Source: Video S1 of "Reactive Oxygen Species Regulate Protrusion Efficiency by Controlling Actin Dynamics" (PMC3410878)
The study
The authors use PtK1 cells, an epithelial line from marsupial kidney that spreads into large, thin fronts, and test what hydrogen peroxide (H2O2) does to cell migration, edge behaviour and the actin cytoskeleton.

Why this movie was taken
It is the control for companion movies of cells given 500 µM H2O2, with or without other compounds. Cells were starved overnight in low serum (0.5% FBS), filmed for 15 min in medium only, then for 45 min in control medium with added water (H2O, not H2O2). A black frame marks the medium change. Single-panel phase contrast at 37°C, with no fluorescent marker; 20x objective with 1.5x magnification, one image every 20 s, about 60 min in total (181 frames). No clock or scale bar is visible in the first and last frames. The authors analysed edge movement with kymographs drawn along lines at right angles to the cell edge.

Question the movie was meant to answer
How do the free edges of these cells behave over time without H2O2, and does anything change after control medium is added?

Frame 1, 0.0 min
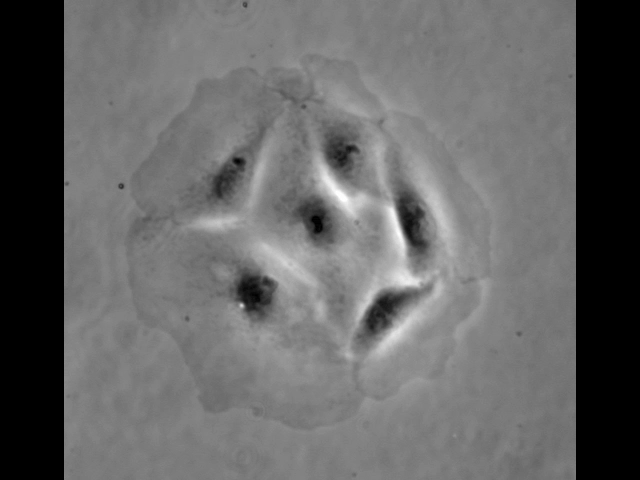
This is a small island of PtK1 epithelial cells. About six nuclei are visible, with one cell largely enclosed by its neighbours and the rest sending broad, thin fronts onto bare substrate. At such free edges, other work shows that actin polymerizes against the membrane in a narrow lamellipodium, flows rearward, and meets a lamella where myosin II contracts and adhesions grip the substrate. The balance between assembly, flow and adhesion, tuned by Rac and Rho signalling, sets whether each stretch of edge protrudes or retracts. The movie asks how those edges behave without added H2O2, and whether changing the medium, with its brief flow and fresh solution, disturbs them.

The cells are well spread and coherent. Their thick, phase-dark nuclear regions sit inward, and pale lamellae extend outward almost free of organelles. The dark body in the central nucleus is probably a nucleolus. Bright phase halos follow the steeper cell borders in the interior, where the cells are thickest, while fine seams mark contacts reaching the margin. Shallow lobes and notches scallop the outer edge, so neighbouring stretches have probably been protruding and retracting out of step, despite overnight low serum. One frame cannot show which are moving now.

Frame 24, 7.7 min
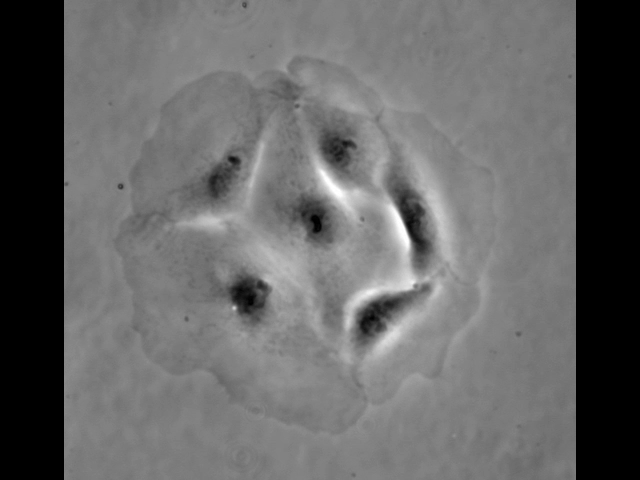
The cells' free edges are cycling between protrusion and retraction before any medium change, each stretch on its own schedule, but protrusion is winning: about half the rim advances, a fifth draws back, and the island's spread area grows by about 4%. In the large lower-left cell, the broad concavity on its outer flank fills and advances by more than half a nuclear width, while the corner just below it pulls back steadily from the first minutes by about half a nuclear width, leaving a notch between them. The upper-left cell advances along its outer flank, smoothing its scalloped margin, and the right-hand cell pushes its outer flank outward. Because one cell does both at once, control must be local. Probably Rac-driven actin assembly outruns rearward flow where the edge advances, while myosin contraction with weakened assembly or adhesion lets neighbouring stretches withdraw; in other mammalian cells Rac activity marks local protrusion and Rho follows during retraction [PMC10724141].

Junctions hold, and the nuclei shift far less than the edges, the two lower ones by about a sixth of a nuclear width, so rim remodelling outpaces any movement of the island. A wider phase halo along the inner side of the lower-right cell's nuclear region suggests that this border is steepening, though contraction is only one possible cause.

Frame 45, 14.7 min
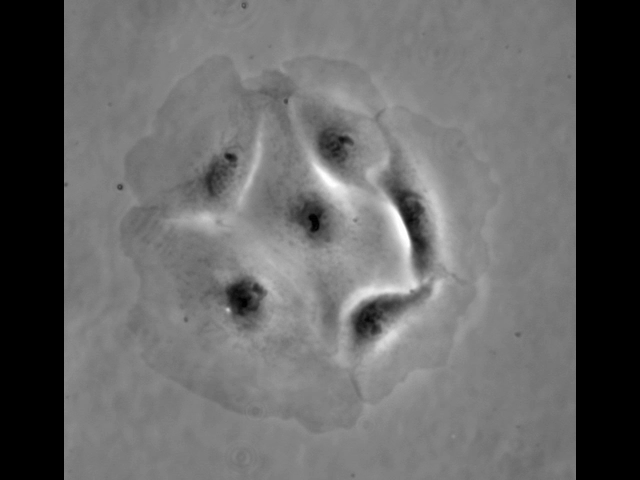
The free edges have reversed several of their earlier moves, which supports local cycling as the unstimulated baseline, with no medium change yet. In the lower-left cell, the notch deepens until about 9 min and then refills, mostly after 11 min, leaving a smoother lower margin. Its outer corner, which advanced earlier, gains a little more and then holds, while the flank above the corner draws in by about a quarter of a nuclear width. The lower-right cell similarly fills its notch as the edge nearer its right-hand neighbour draws back.

The upper-left cell pushes its upper front outward over several minutes but pulls back beside the adjoining cell, opening a cleft, and its outer flank becomes scalloped again. The right-hand cell's flank advances until about 10 min and then stops. The island's net spreading therefore slows and levels off from about 12 min. Actin assembly has probably restarted where notches fill, while retracting stretches lose assembly or adhesion. Fine ridges near the lower-left cell's uppermost outer corner may be ruffles or folds raised by compression; phase contrast cannot separate these.

The nuclei shift only slightly, with the two lower ones again edging toward the lower-left cell's outer side, so edge exploration still dominates over net migration.

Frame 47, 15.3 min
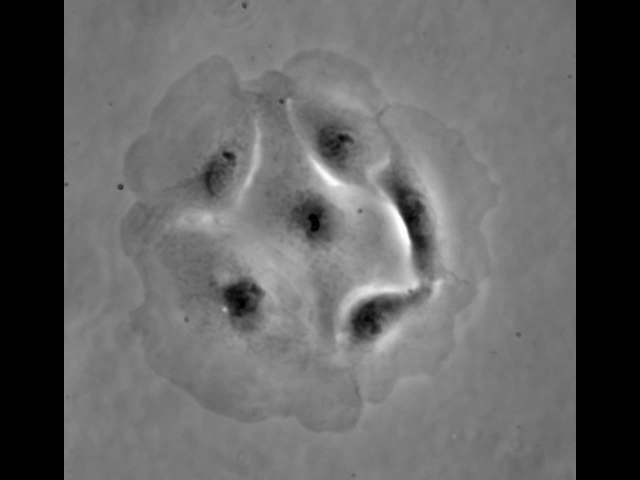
The medium change falls in this gap, and the island comes through it intact. No cell rounds up or detaches, nuclei and junctions stay almost in place, and the broad lamellae remain spread, so adhesion evidently withstood the exchange. The net balance at the rim has tipped outward again after levelling off beforehand: about a third of the rim has advanced and under a tenth has drawn back. The upper-right cell's outer front has advanced most clearly, parts of the upper-left margin have moved out, and the lower-left cell's smooth lower margin has become scalloped, bulging in one stretch beside a notch. The same cell indents along its outer flank, and the right-hand cell's flank does not join the advance, so control is still partly local.

The narrow tab that the central cell appears to extend between the two upper cells has lost its dark, thick look and lies flatter, probably as a ruffle or fold relaxed and spread, although a slight loss of image contrast contributes. The ridges at the lower-left cell's upper corner persist.

Actin assembly has probably strengthened along several fronts. The pause for the exchange may exceed the nominal 40 s, so this step gives no reliable rate and cannot prove a response to fresh medium.

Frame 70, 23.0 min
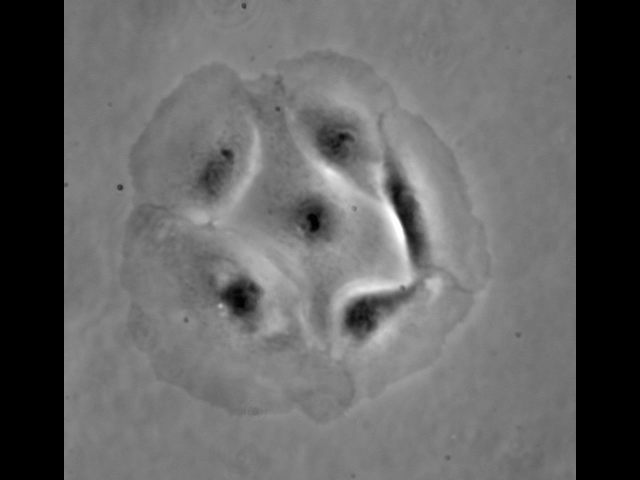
The island first keeps spreading in control medium and then retracts along most of its rim. Several fronts advance for about three minutes after the exchange, led by the upper-right cell, with the upper-left cell and the lower-left cell's lower margin also gaining, until spread area peaks at about 18 min, some 9% above the start. The balance then reverses: by 23 min the island has lost about half of that gain. The right-hand cell's flank draws in furthest, starting at about 16 min, while the upper-right cell's front, the upper-left margin and the lower-left cell's bottom lobe fall back after 18-19 min, leaving smooth or finely toothed margins. The lower-left cell's indented outer flank is the main exception and fills. Actin assembly probably no longer outpaces rearward flow along much of the rim, and higher contraction could have the same effect.

The interior changes too. The central cell's border with the upper-right cell straightens as its halo weakens, and the right-hand cell's nuclear region narrows. Oblique streaks sharpen between the lower-left and central nuclei, perhaps stress fibres or folds, so rising tension is plausible but unproven. A phase-bright patch separates beside the lower-left nucleus from about 20-22 min.

Added H2O2 cannot be the cause. The timing suits a brief effect of the exchange, but spontaneous cycling could coincide with it. Cells remain spread and joined.

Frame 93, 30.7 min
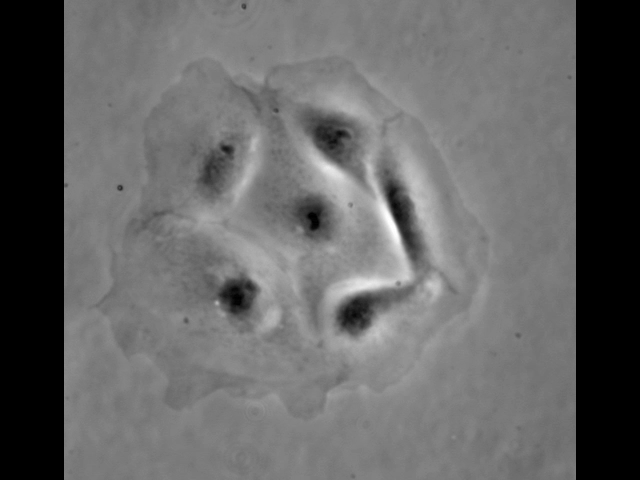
The rim breaks back into local lobes and notches, but the island does not regain the area it lost. Retraction continues until about 28 min, bringing spread area back to its starting level, and then levels off. The smoothing at 23 min was therefore passing, while the net withdrawal was not reversed in this interval. The lower-left cell changes most. Its bottom lobe has flattened by about 24 min, leaving a dark band parallel to the margin, perhaps a fold or an actin arc in the compressed lamella. Separate lobes then push out along the lower margin by about 27 min while the stretches between them withdraw. Its outer flank advances against the general trend, drawing into a pointed tip after about 29 min. Actin assembly is probably concentrating in a few patches, and the concave arcs flanking the tip suggest that adhesions hold it while tension pulls the neighbouring edge inward.

Elsewhere, retraction dominates. The upper-left and right-hand cells lose ground along their outer flanks, and the upper-right cell's shoulder falls back while its opposite corner spreads toward the central cell's tab, which recedes.

The lower-right nuclear region moves about a fifth of a nuclear width toward the lower-left cell and rounds up from a wedge toward an oval; the other nuclei move less and the cells stay joined. A delayed effect of the exchange remains possible.

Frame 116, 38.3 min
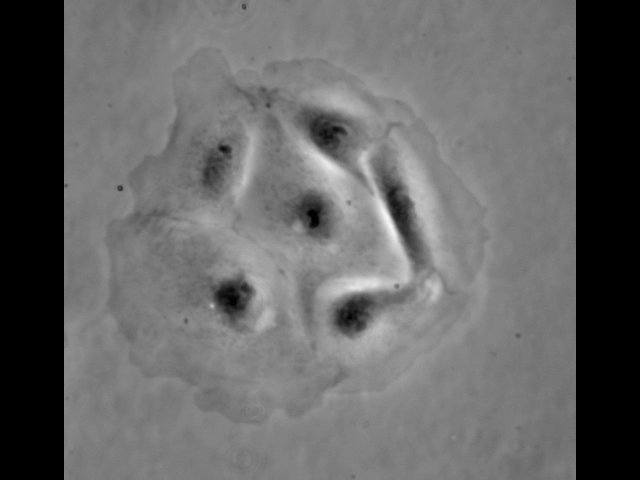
The island regains a little ground, about 3% in area, well short of its 18 min peak, as the lower-left cell first smooths its rim and then breaks it into lobes again. Its pointed tip is blunted by about 32 min while the recessed shoulder above spreads outward, rounding the flank. Along its lower margin, the gap between the two lobes fills to a nearly continuous arc by about 35 min, and the dark band behind the margin fades as the lamella re-extends. The middle then bulges by 37 min as the old outer lobe withdraws. Protrusion has thus moved into a stretch that was withdrawing earlier, probably as actin assembly shifts sites. The tip's quick loss fits adhesion release, though this is unlabelled.

The upper-left cell pushes out its upper lobe and lower flank while the stretch between caves in, mostly after 35 min. These opposite moves within one cell again point to local control rather than whole-cell shrinkage.

The seam between the upper-right and right-hand cells becomes kinked, and the nearby border sharpens to a corner, so junctions adjust without separating. Nuclei shift by only about a tenth to a fifth of their width. More than 20 min after the exchange, local advance and withdrawal are again nearly balanced.

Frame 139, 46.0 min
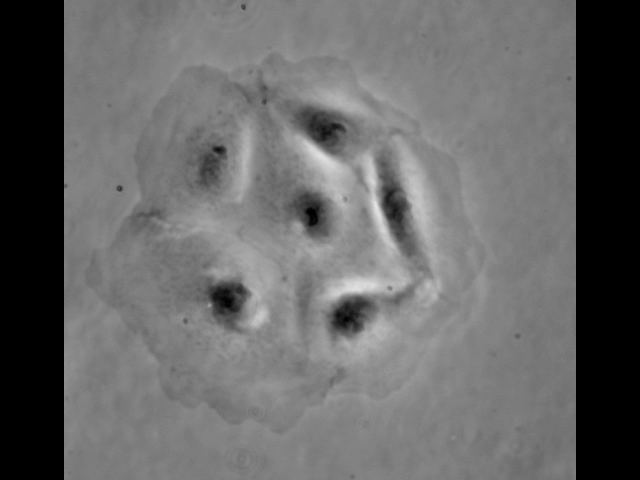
The island keeps trading protrusion between neighbouring stretches of rim, with only a slight net loss of area (about 1%) some 30 min after the exchange. In the lower-left cell, the rounded outer flank extends, mainly after 41 min, into a blunt tip while the shoulder above and the edge below recede. The gap beside its bottom lobe fills. Actin assembly has probably become focused at the tip as tension or lost adhesion draws back its flanks. Ridges sharpen at the shrinking shoulder, consistent with folding as the lamella compresses, though ruffling could look similar.

The upper-left cell does the reverse: its upper lobe sinks and its caved-in flank spreads outward, leaving a smooth arc by about 45 min. The upper-right cell's front draws in slightly and then advances after about 44 min. The right-hand cell loses ground along its outer flank, mostly before 43 min.

Inside, the halo at the central cell's sharp corner fades, suggesting that this border has become less steep, perhaps as tension or cell thickness shifts. The lower-left nucleus moves slightly toward the new tip. This continues a slow drift in the same direction as the cell's advancing flank, while junctions hold.

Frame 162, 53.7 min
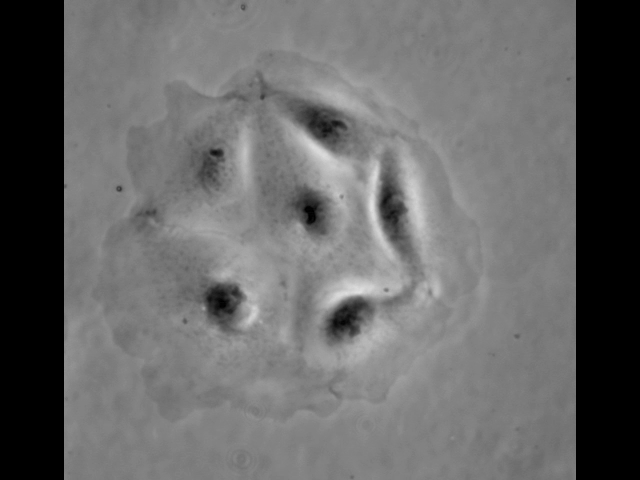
The upper-left cell loses the smooth arc it had at 46 min, as shallow scallops appear by about 49 min and deepen into two notches from 50 min on. Its front beside the central cell's tab caves in furthest, leaving a pointed lobe, while its outer flank advances. Actin assembly probably persists only at the protruding lobes, and the point suggests an adhesion holding as tension draws in the margin beside it.

The lower-left cell again swaps sites. Its blunt tip recedes and the shoulder above spreads, rounding the flank. Farther down, a notch opens by about 49 min beside an advancing outer lobe, then shallows by the end, as the former bottom lobe withdraws. The upper-right and right-hand cells mainly smooth and draw in slightly.

The right-hand cell's inner border bows toward the central cell, probably because tension at the contact has redistributed. Nuclei barely move and junctions hold, so local cycling persists nearly 40 min after the exchange.

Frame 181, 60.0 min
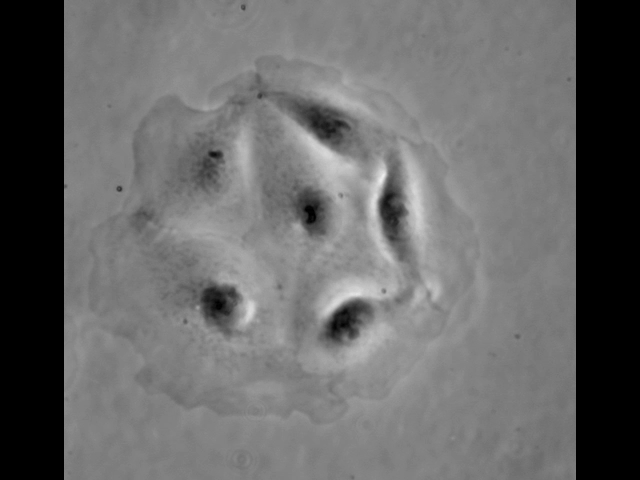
The island ends with its rim still trading protrusion and retraction about 45 min after the exchange. In the upper-left cell, the notch on the outer flank is largely filled by about 57 min while the lobes on either side draw back, leaving a rounded margin by 59 min. The former point has blunted, which fits release of the suspected adhesion. Its front beside the central cell keeps withdrawing, and the central cell's tab spreads into that side as a thin flap.

The lower-left cell advances along its outer flank, most clearly late in the interval, while its outer lower lobe withdraws and another lobe extends next to the lower-right cell. Actin assembly has probably shifted sites again. The right-hand cell loses a little ground.

The dark bridge between the right-hand and lower-right nuclear regions pales, suggesting local thinning, yet the cells remain joined and the nuclei move little within this interval.

Across the hour, local cycling precedes and outlasts the exchange. The one broadly shared change is the spreading that peaks about 3 min after the exchange and the retraction that follows until about 28 min; spread area then stays near its starting level. Over the same hour the lower-left side gains ground and the right-hand side loses it, so the island also shifts slowly.

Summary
This PtK1 island keeps its cells joined while stretches of each free edge explore independently. At such edges, other work shows, actin assembly pushes the membrane outward while rearward flow, myosin contraction and adhesion loss favour withdrawal; Rac activity accompanies local protrusion and Rho follows during retraction [PMC10724141]. The local switching seen here probably reflects shifts in that balance.

Before the medium change, notches form and refill (deepest at about 9 min in the lower-left cell) while adjacent stretches of the same cell move the opposite way, and spread area grows by about 6% before levelling off. The cells stay spread through the exchange at about 15 min. Several fronts then advance together for about 3 min, to a peak some 9% above the starting area. About three quarters of the rim next withdraws, until area is back at its starting level by about 28 min. The lower-left cell's outer flank goes against this trend and draws into a pointed tip. Sites of protrusion then keep swapping until 60 min, with area staying within about 3% of the start.

A slower movement runs beneath the cycling. The two lower nuclei each travel a little under a nuclear width toward the lower-left cell's outer side, relative to substrate debris. On that side the rim advances, while the right-hand and lower-right rims draw in, so the centre of the island's outline shifts by nearly half a nuclear width.

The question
Without added H2O2, the free edges alternate between protrusion and retraction, locally and largely out of step, throughout the hour. Frames from 0 to 14.7 min establish this before the exchange, and those from 30.7, 46.0 and 60.0 min show it continuing in control medium, with average edge speed after 38 min only slightly above that before the exchange.

Something does change after control medium is added. The exchange causes no visible detachment or collapse, but a brief shared advance and then a broad retraction follow it, with faster edge movement between 23 and 28 min. The area lost from the peak is not regained. No such broad retraction occurs in the 15 min before, and the timing suits a transient effect of flow or fresh medium, yet one island and one exchange cannot exclude chance. A treated cell should therefore be compared with this control at matched times after exchange. The pause is of unknown length, and phase contrast cannot test the proposed actin, Rac or adhesion mechanisms.

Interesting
1. All six nuclei have a component of drift toward the side of the two left-hand cells, but not equally. The two lower ones move furthest in that direction, the upper-right one moves about as far but mainly toward its own free front, and the right-hand one moves inward, away from its free edge. With one side of the rim gaining and the other losing, slow biased migration is likely, but internal rearrangement must also contribute. I am confident of the displacement, not its cause. Tracking nuclei, junctions and substrate debris over many hours, with traction force maps, would separate these.

2. The upper-right cell's nuclear region becomes elongated, while the lower-right one changes from a wedge to an oval. Redistributed junctional tension could do this, as could changing thickness. I am confident of the outlines, less so of tension. Junction ablation with labelled myosin II and E-cadherin, plus confocal height measurements, would test it.

3. A phase-bright patch separates beside the lower-left nucleus at about 20-22 min, on the side facing away from its drift, sharpens into a crescent by about 30 min and brightens to the end as it travels with the nucleus. It could be a steep cell-surface slope behind the nucleus or a fluid-filled vacuole. I am unsure which. Confocal imaging with membrane and nuclear labels, plus a fluid-phase dye, would distinguish them.

